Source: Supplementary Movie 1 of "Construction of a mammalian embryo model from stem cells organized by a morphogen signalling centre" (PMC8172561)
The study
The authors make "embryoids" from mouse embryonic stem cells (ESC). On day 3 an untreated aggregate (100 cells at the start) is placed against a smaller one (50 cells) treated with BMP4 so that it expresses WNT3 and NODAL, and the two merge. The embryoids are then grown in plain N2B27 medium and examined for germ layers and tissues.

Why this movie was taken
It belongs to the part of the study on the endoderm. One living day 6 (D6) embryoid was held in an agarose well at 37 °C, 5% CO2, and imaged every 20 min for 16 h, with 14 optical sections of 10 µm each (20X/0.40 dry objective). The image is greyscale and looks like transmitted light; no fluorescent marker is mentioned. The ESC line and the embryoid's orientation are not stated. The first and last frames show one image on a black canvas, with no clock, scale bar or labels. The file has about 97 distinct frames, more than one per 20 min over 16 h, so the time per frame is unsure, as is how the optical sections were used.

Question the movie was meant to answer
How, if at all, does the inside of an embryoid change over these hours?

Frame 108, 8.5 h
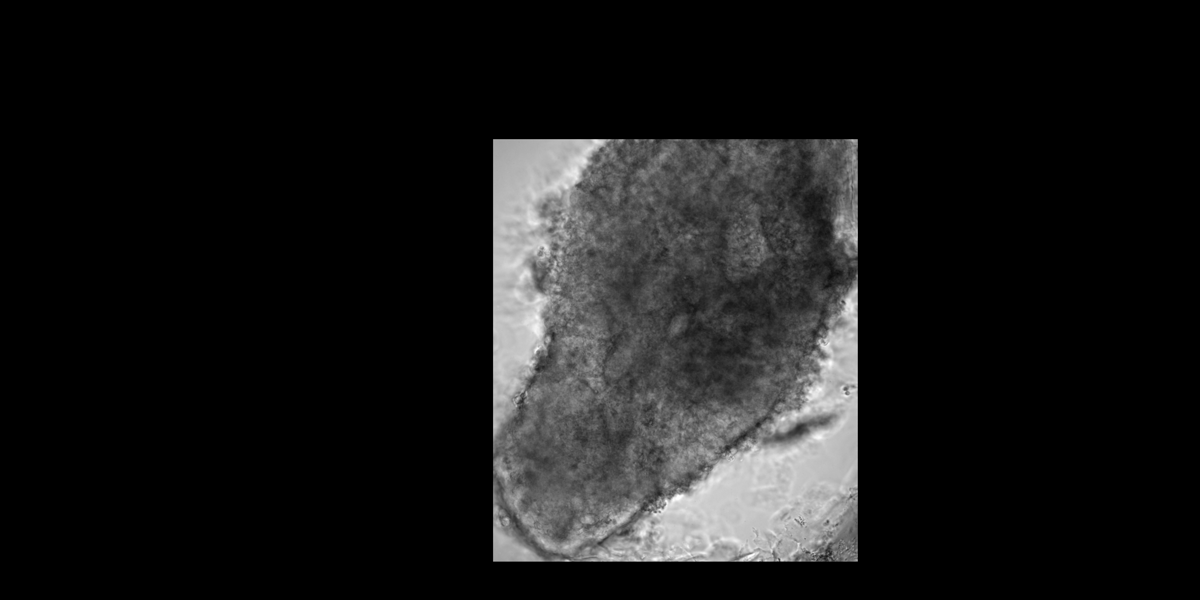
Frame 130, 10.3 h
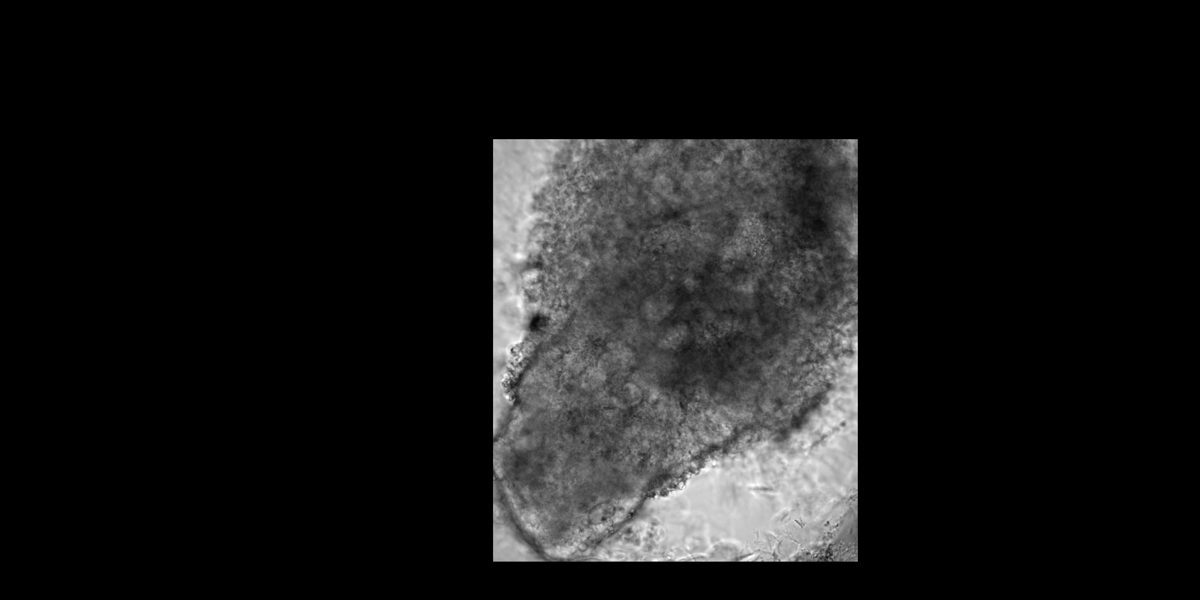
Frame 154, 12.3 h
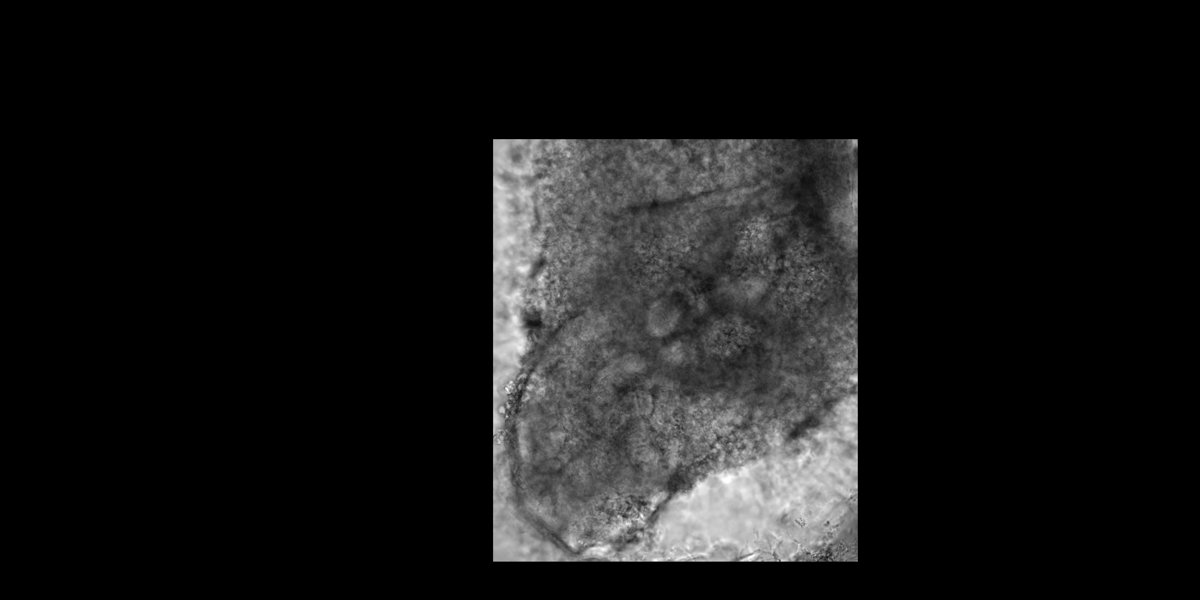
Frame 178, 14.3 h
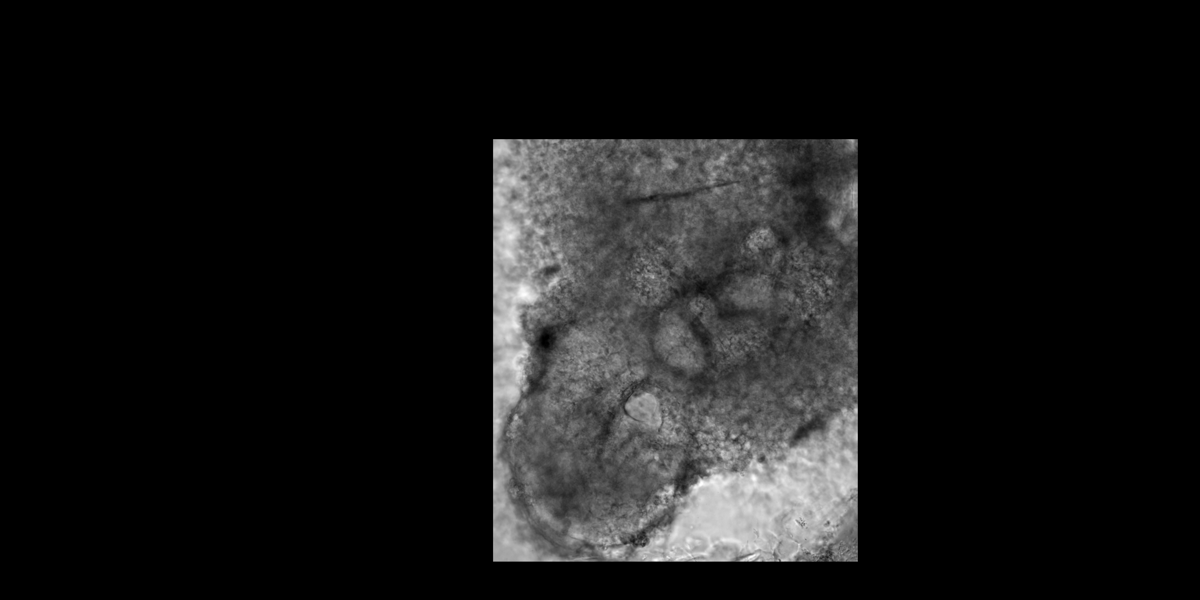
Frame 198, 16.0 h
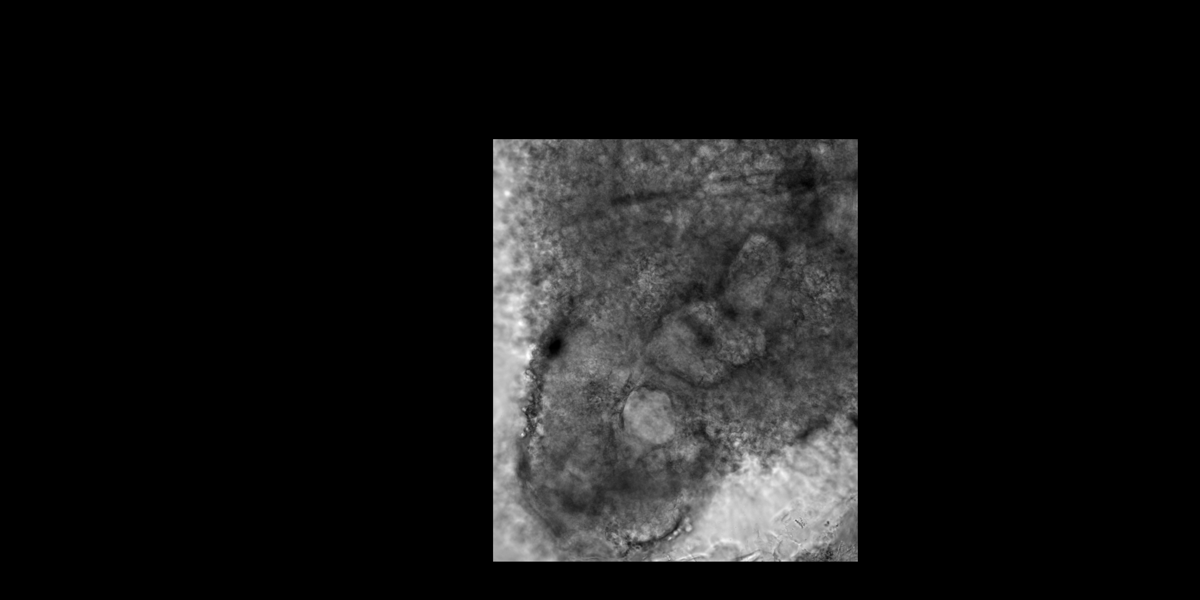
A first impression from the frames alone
Separate mid-body spaces meet in two steps and end within one lobed border. At 12.8-13.2 h the oval, the smaller pale space and the granular patch are separate. The two pale spaces touch at about 13.7 h and share an outline by 14.2 h; from about 15.1 h the granular patch lies inside the same dark, lobed border. A dark spot or partition stays inside the merged outline to the end. In other organs, ducts can form by small lumens coalescing. If these spaces are endodermal, tube formation by joining would differ from the sheet folding that forms the mouse gut. Overlap in depth could give the same picture, and the lasting partition keeps that open.

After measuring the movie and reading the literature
Two small cavities join inside an embryo model
Inside one living mouse stem-cell embryo model, the dark wall between two small neighbouring spaces disappears and they become one, an example of the merging of gut cavities that the authors already report from this movie; whether a third, grainy patch really opens into them is not shown.

What cannot be tested comes first. The movie has no marker, no depth series and no dye, so endodermal identity and fluid continuity are inferred, and no mechanism is tested. It shows one embryoid.

In mouse embryos the gut tube forms by folding of a sheet (established knowledge). In these embryoids separate cavities seem to join instead. In the mid-body group one of five measured pairs clearly does. A pale oval and a smaller pale space are separate objects in 6 of 6 pictures (frames 156-166) and one object in 8 of 8 (168-182), at two thresholds. Their summed area is kept at the moment of joining, 1128 to 1077 pixels, as expected if two spaces become one. The valley between them falls from 65 grey levels at frame 162 to about 10 at 172, while six other pairs keep theirs. Sharpness and picture-to-picture correlation do not dip. Against this, the valley rises briefly at frame 178, there is a 1.7-pixel shift at 164-166, and 13 of 73 random separated pairs also lose their gap. I put real joining at 0.8.

The second step is not confirmed by measurement. By eye, the granular patch lies within the same lobed border from frames 182-186. But it joins the merged outline in 0 of 8 thresholded pictures, its valleys do not fall (34 to 37; 49 to 66), and its gap ends at 0.54. Speckle weakens these tests, and 168-182 covers only the start, so they do not exclude joining. Overlap in depth or loose cells fit as well; I put a true opening at 0.4. A fourth, small granular space above shows a partial fall in path gap but no lasting fall in valley depth. The 'partition' starts as the bar between merged oval and patch and later looks like a dark core; pillar, fold or overlying cells cannot be told apart.

The finding is in the source paper, which says of this movie that cavities 'merged together into a single large cavity' and shows Sox17 rings at D5.5 and one irregular cavity at D6.0. In Supplementary Fig. 9i, 35% of 100 D6.5 embryoids fall in the group pictured with separate rings; Supplementary Figs 10 and 15 add later gut markers and a D6 SOX17-lined lumen. Fusion of several lumens into one is also known from MDCK, pancreatic and epiblast cysts (PMC12238380). What remains is frame-level detail of one joining, and that this embryoid still has more than one space at the end. The other movie cannot test it.

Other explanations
1. Overlap in depth or focal slip. For: single view, unknown use of the 14 sections, outer edge blurs through the movie, 1.7 px shift at 164-166. Against for step 1: no loss of sharpness or correlation, area kept, neighbouring walls persist. About 0.12 for step 1; about 0.45 for the patch, where it fits as well as joining does.
2. Clearing tissue reveals one cavity always connected out of plane. For: the middle becomes more transparent. Against: the wall gained contrast (37 at frame 150 to 65 at 162) before it vanished. About 0.15.
3. The granular patch is loose or dying cells, or an epithelium seen face-on, not a lumen. For: coarse texture to frame 190 and no joining by threshold. Against: common border by eye. About 0.45; it overlaps with rival 1 for the patch.
4. Non-endodermal spaces. No marker excludes this; position and timing match the Sox17 cavities. About 0.2.
5. Encoding or splice artefact: excluded by a check.

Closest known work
Nearest: PMC8172561 (source; passages, Figs 1 and 3, Supplementary Figs 9, 10, 15 opened): same movie and same claim of merging cavities. Left as new: only frame-level detail of one joining.
PMC12238380 (passages opened): lumens in MDCK cysts, pancreatic spheres and epiblasts rise in number, then fuse to one, by pressure or cell motion. Same: fewer lumens through fusion. Differs: small cysts, no gut endoderm.
PMC9033300 (passages opened): gastruloid endoderm from E-cadherin islands flowing to the tip; no cavity merging in the passages read.
Zebrafish gut single-lumen papers (Alvers 2014, Bagnat 2007) are seen only as references in PMC12238380; PMC3929411 could not be opened, so a lead, not a test.

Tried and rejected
Brightest-path gap for the granular patch: did not close (0.61, 0.73, 0.54), and speckle makes it insensitive. Threshold joining of the patch: 0 of 8. Straight-line valleys for the upper granular space: no lasting fall, against the partial fall in its path gap. Random-pair null: 13 of 73, so no claim of rarity. The kymograph's sharp end near 165 partly follows hand-placed seeds; replaced by jittered valleys and threshold outlines. The valley's brief rise at 178 is unexplained. Literature searches found nothing closer in the open collection.

